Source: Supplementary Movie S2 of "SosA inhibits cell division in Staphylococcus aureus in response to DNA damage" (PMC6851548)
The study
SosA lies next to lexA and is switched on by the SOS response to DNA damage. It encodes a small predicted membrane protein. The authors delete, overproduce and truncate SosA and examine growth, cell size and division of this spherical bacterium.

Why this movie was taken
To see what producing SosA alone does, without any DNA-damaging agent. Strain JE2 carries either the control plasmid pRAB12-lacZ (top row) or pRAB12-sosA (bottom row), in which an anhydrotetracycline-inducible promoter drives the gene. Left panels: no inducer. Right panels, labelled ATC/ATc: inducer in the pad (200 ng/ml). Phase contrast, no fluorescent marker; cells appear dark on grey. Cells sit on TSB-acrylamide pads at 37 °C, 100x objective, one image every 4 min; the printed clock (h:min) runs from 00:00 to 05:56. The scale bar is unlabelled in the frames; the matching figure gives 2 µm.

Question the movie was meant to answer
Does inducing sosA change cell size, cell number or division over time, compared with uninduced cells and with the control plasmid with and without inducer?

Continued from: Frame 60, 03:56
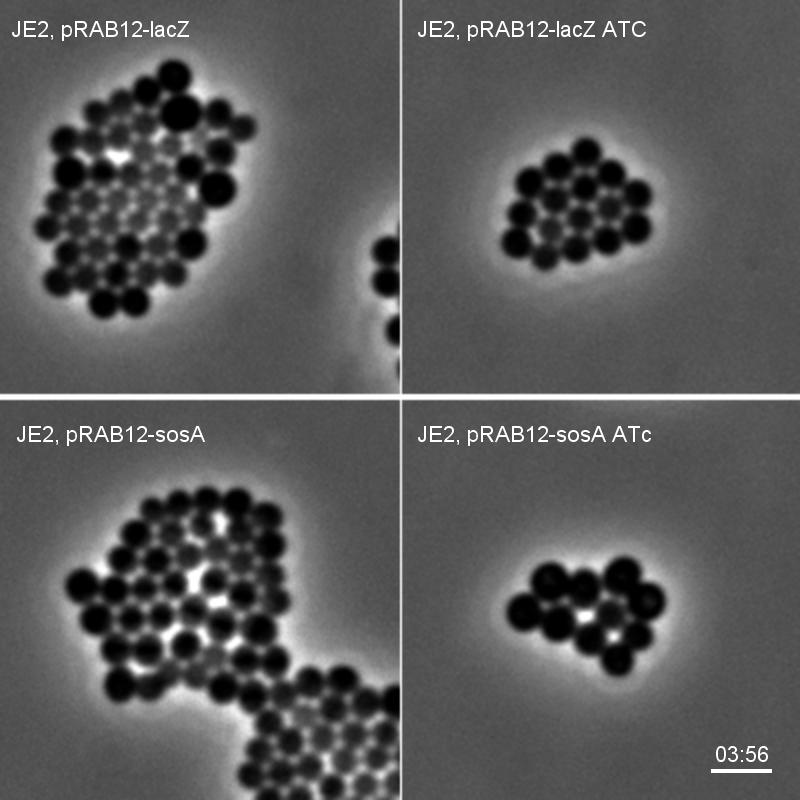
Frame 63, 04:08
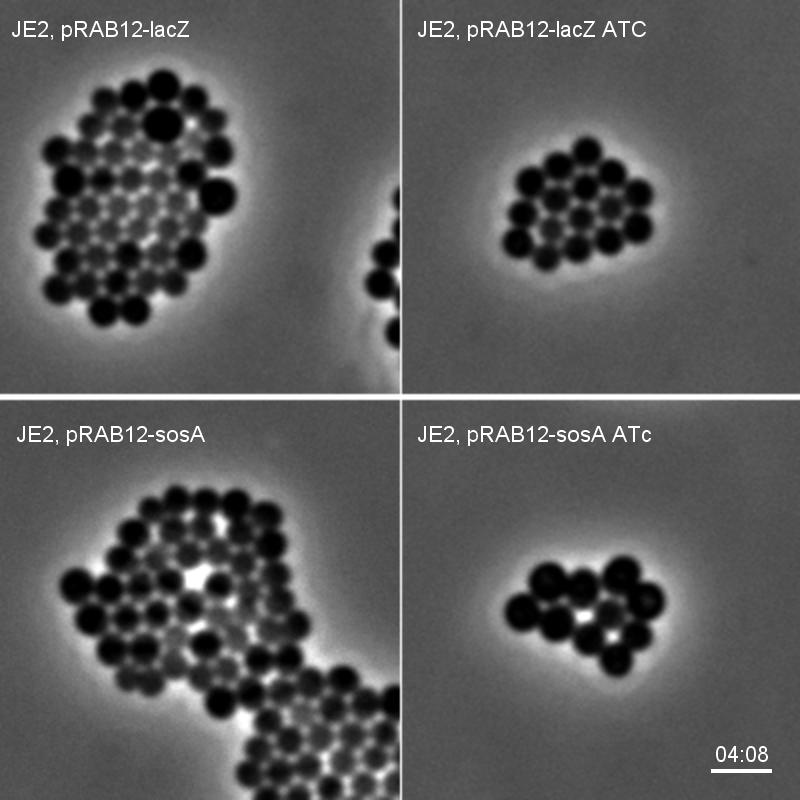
Without inducer, the sosA strain keeps dividing, while neither induced group adds a cell, so this interval again fails to isolate SosA. Uninduced sosA rises from about 42 to 46. Two interior or edge cells have split by 04:00 and a large peripheral cell by 04:04, and another interior cell probably splits by 04:08. The newest daughters are paler, and cells at the lower margin slide inward and fill much of a gap by 04:08, so separation and repacking go together.

Uninduced lacZ stays near 45. Its outlying cells tuck in and an internal gap closes, a rearrangement without division that cell adhesion or the pad's liquid film could drive. Its two largest cells, about 1.3 µm, remain unseparated. Both were born at about 01:48–01:52, so they have gone more than two hours without dividing despite making no induced SosA.

Induced lacZ holds at 16; most of its cells are now about 55–80 minutes old, at or beyond the age at which their mothers divided. Induced sosA stays at ten, larger but not visibly enlarging, nearly an hour after its last separation. A stall in growth as well as division does not look like a pure division block.

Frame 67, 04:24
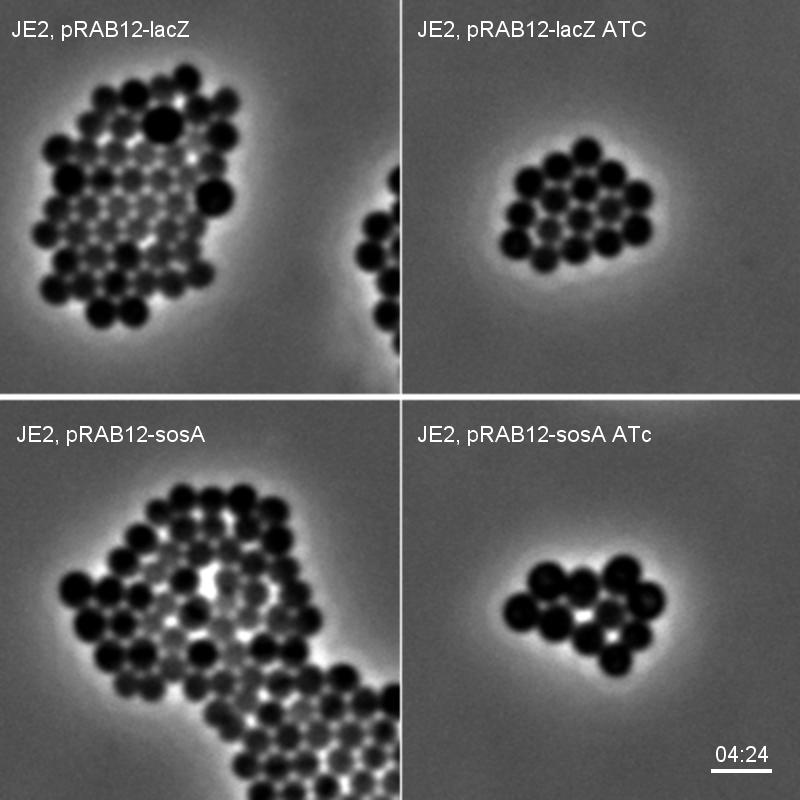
Without inducer, cells keep completing divisions but add little mass, while both induced groups stay fixed in number and nearly so in size. Uninduced sosA rises from about 46 to 51 or 52. Two interior cells split by 04:12, another beside the neighbouring microcolony by 04:16, one bordering the central gap by 04:20, and the large cell at the junction by 04:24. Each change from one dark coccus to smaller, paler daughters occurs between consecutive images, consistent with abrupt splitting of a septum built beforehand. The cluster's outer extent hardly grows, so these look like reductive divisions, perhaps as nutrients or oxygen run down.

Uninduced lacZ gains about three cells, including the division of its large outermost cell by 04:20; two cells of about 1.3 µm still have not separated, about two and a half hours after their births.

Induced sosA stays at ten large cells, over 70 minutes after its last separation, and induced lacZ at 16 smaller ones; the summed cell area of each rises only about 2–3%. Because the stall is shared, only the size difference still points specifically to SosA.

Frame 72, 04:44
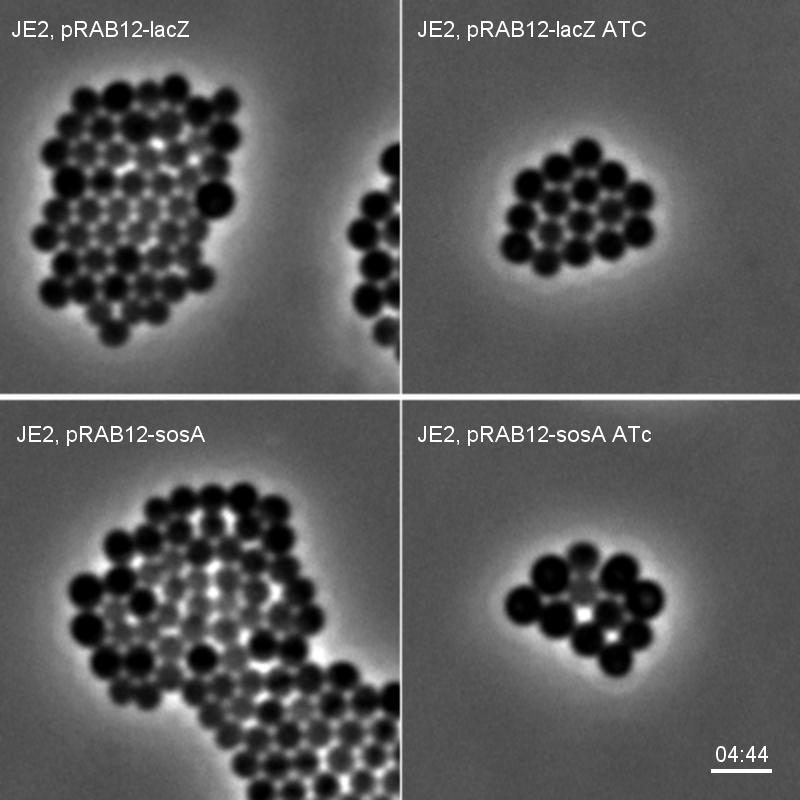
A SosA-producing cell completes division while induced lacZ cells stay static, so even after more than four hours in inducer SosA has not abolished septation or splitting. Between 04:36 and 04:40, a mid-sized cell flanked by two larger ones separates into two paler daughters of about 1.0 µm, raising that group from ten to eleven, roughly 90 minutes after the group's last division. This cell was born at about 02:36, so its cycle took about two hours. It was the smaller daughter of that division, yet it divides before its larger sister, which remains undivided beside it near 1.3 µm. Size alone therefore does not set which cell divides next. Induced lacZ holds at 16 with little enlargement, leaving a SosA-independent slowdown likely.

Without inducer, uninduced lacZ gains three cells: one of its two long-undivided large cells and one lower-edge cell split by 04:32, and that cell's neighbour by 04:36. That large cell was delayed, not permanently blocked, dividing about 2 h 40 min after its birth; the other still has not separated after nearly three hours. Uninduced sosA gains about three cells, whose daughters repack and largely fill the central gap.

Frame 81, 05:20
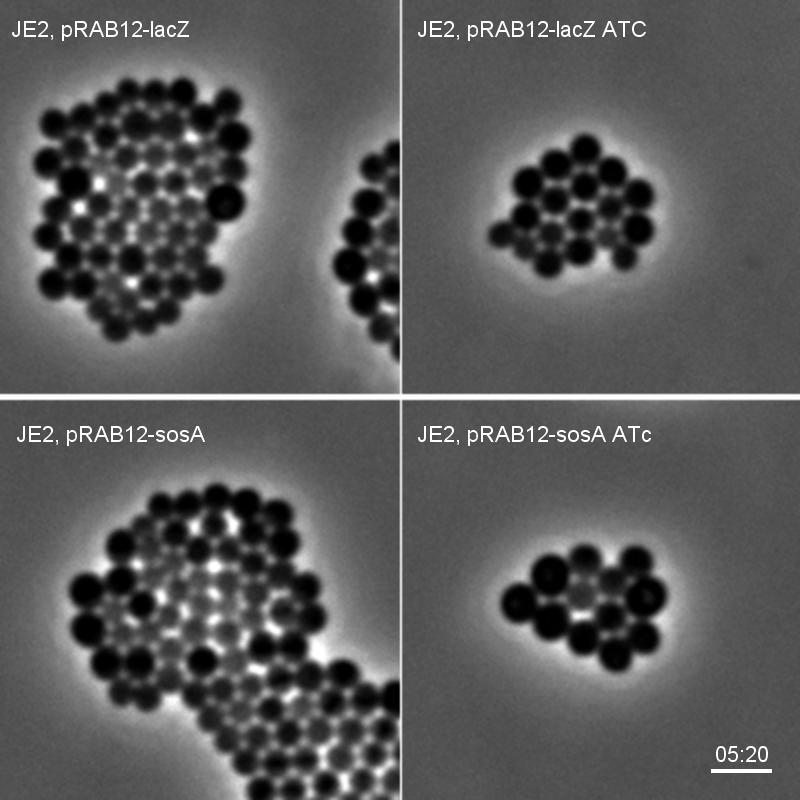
Cells in both inducer groups still finish occasional divisions, so the late slowdown is slow cycling rather than arrest, and it is not specific to SosA. In induced sosA, one of the large cells beside the pair born at about 04:40 separates between 05:04 and 05:08 into daughters of about 1.0–1.1 µm, taking the group from 11 to 12. That cell was born at about 02:20, so it took almost three hours, the longest completed cycle in this group; a cell enlarged under SosA can therefore still complete and split a septum. Before this division, between 04:48 and 04:52, the cells shift together, closing the lower of two central gaps and narrowing the other, so they repacked without needing a new separation. Several neighbours remain near 1.3–1.4 µm.

Induced lacZ goes from 16 to 18 as two lower-edge cells split, by 04:52 and 05:12, after cycles of nearly two and about two and a half hours. That supports a SosA-independent slowdown.

Without inducer, lacZ gains about three or four cells, all by 05:04, then holds still; its largest cell remains undivided, about three and a half hours after its birth. Uninduced sosA gains perhaps one. Those crowded populations, now barely growing, are probably running short of nutrients or oxygen.

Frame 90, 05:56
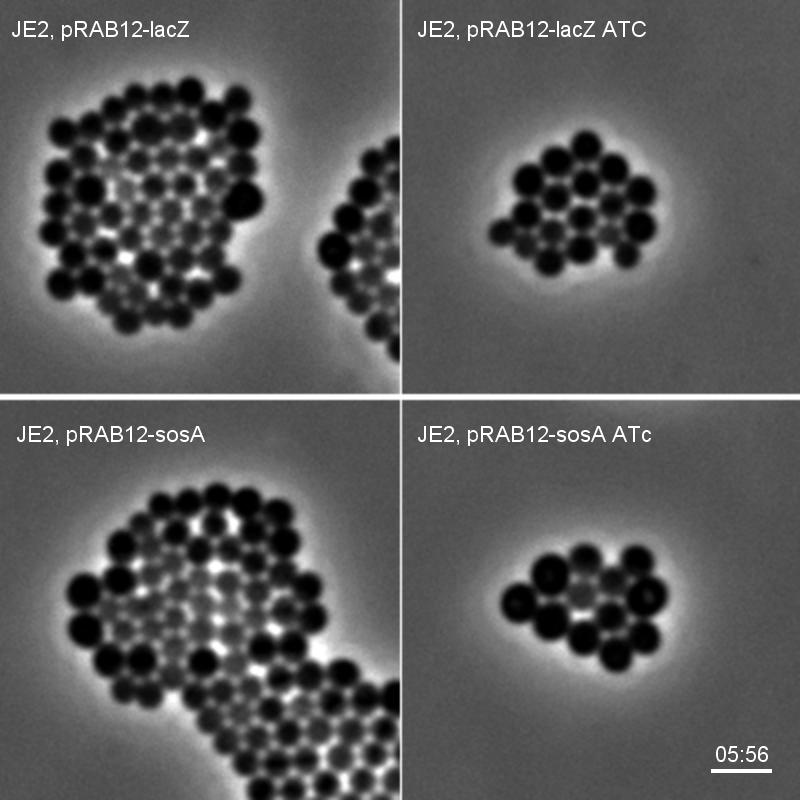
Both induced groups end in a shared standstill: lacZ stays at 18 cells and sosA at 12, without visible enlargement or splitting, so this late stall cannot be assigned to SosA.

Without inducer, the cells mostly repack. The lower lacZ cells rearrange around 05:36, opening new gaps, with little clear increase in number. The largest peripheral lacZ cell lengthens from round to oval by 05:44 but has not separated, although it was born at about 01:48, over four hours ago. It is perhaps nearing division, and it shows that long-delayed, oversized cells also occur without induced SosA. In uninduced sosA, one dark interior cell gives way to smaller, paler cells, probably by division.

Over six hours, two induced sosA founders reach 12 cells, several still 1.3–1.4 µm, against 18 mostly smaller ones in induced lacZ. The two groups nevertheless cover almost the same total cell area, about 11 and 12 µm², so the SosA-producing cells grew about as much but partitioned that growth into fewer cells. SosA therefore appears to delay division rather than growth, as expected of an SOS division brake, but does not abolish it. One lineage per condition, general slowing in inducer and no septum marker leave the size of the effect and the step it acts on open.

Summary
*S. aureus* enlarges, builds a cross-wall and splits it abruptly into two cocci. SosA, normally made after DNA damage, was here induced without damage. All groups began as similar pairs. In the induced sosA group both founders still divided, by 00:16 and 01:08, perhaps because their septa were already advanced. The next cycle lagged: from 01:12 to 02:12 that group went only from four to five cells while several swelled to about 1.4 µm and one became oval. Induced lacZ, also four cells at 01:12, reached eight by 01:52.

SosA-producing cells then divided slowly, reaching ten by 03:12 and 12 by 05:08. Both induced groups expanded slowly from the start, their outlines doubling in about 70 minutes over the first 72 minutes against 40–50 without inducer, and induced lacZ later crept from 15 cells at 03:20 to 18 at 05:12. Uninduced cells multiplied in loosely synchronous rounds to about 45 in both strains near 04:08, added several more small, paler cells per group by about 05:00, then largely repacked. Growth without matching division fits a division brake; the overall slowdown was shared by both induced groups.

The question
The movie answers partly. Inducing sosA lowers cell number, enlarges cells and delays division. The clearest evidence is 01:12–02:12: at 02:12 five cells, three of them large, stand against eight smaller ones in induced lacZ and about 15–17 in the uninduced groups. At 05:56 it is 12, several still 1.3–1.4 µm, against 18. Total cell area is nearly equal in the two induced groups, about 7.5 µm² each at 02:36 and 11 against 12 µm² at the end, so the deficit lies in division rather than growth. The uninduced sosA strain divides like uninduced lacZ, so the plasmid alone is not responsible. Division is not abolished, as separations at 02:16, 02:36, 04:40 and 05:08 show. With one followed microcolony per condition and slowing in induced lacZ, effect size remains uncertain. Outlines cannot show whether septum assembly, completion or splitting is delayed.

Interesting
1. SosA-producing cells partly escape the delay: after stalling at five until 02:12, they double to ten by 03:12, while some siblings stay large. In the companion movie, cells induced for a truncated SosA still number four at 03:56 and swell to nearly 2 µm long, so full-length SosA may be removed or weakened in a way that the truncation prevents. In *Bacillus subtilis* two proteases clear the comparable inhibitor YneA (PMC6051672). The partial recovery is fairly clear, the cause a guess. Tagged SosA imaged alongside a septum dye, with immunoblots over time and protease mutants, would test this.

2. Some cells without inducer also become oversized. Two lacZ cells born at about 01:50 reach about 1.3 µm undivided; one divides by 04:32, after about 2 h 40 min, while a peripheral one is still large and oval at 05:56, after more than four hours. Spontaneous DNA damage inducing chromosomal sosA is possible, as is growth variation between neighbours. I am confident of the delay only. An SOS reporter in wild-type and sosA-deleted cells would distinguish these.

3. Induced lacZ cells grow more slowly than uninduced ones from the first hour and nearly stop enlarging after 03:20, while uninduced cells keep dividing. Inducer toxicity, expression burden or pad differences could explain it. Elsewhere, JE2 making dCas9 at half this inducer concentration grew only mildly worse (PMC10870820), so inducer toxicity alone is not an obvious answer. Confidence is moderate: the companion movie reuses these same lacZ recordings, so there is still one microcolony. Empty-vector and plasmid-free cells across inducer doses, on replicate pads, would separate these.

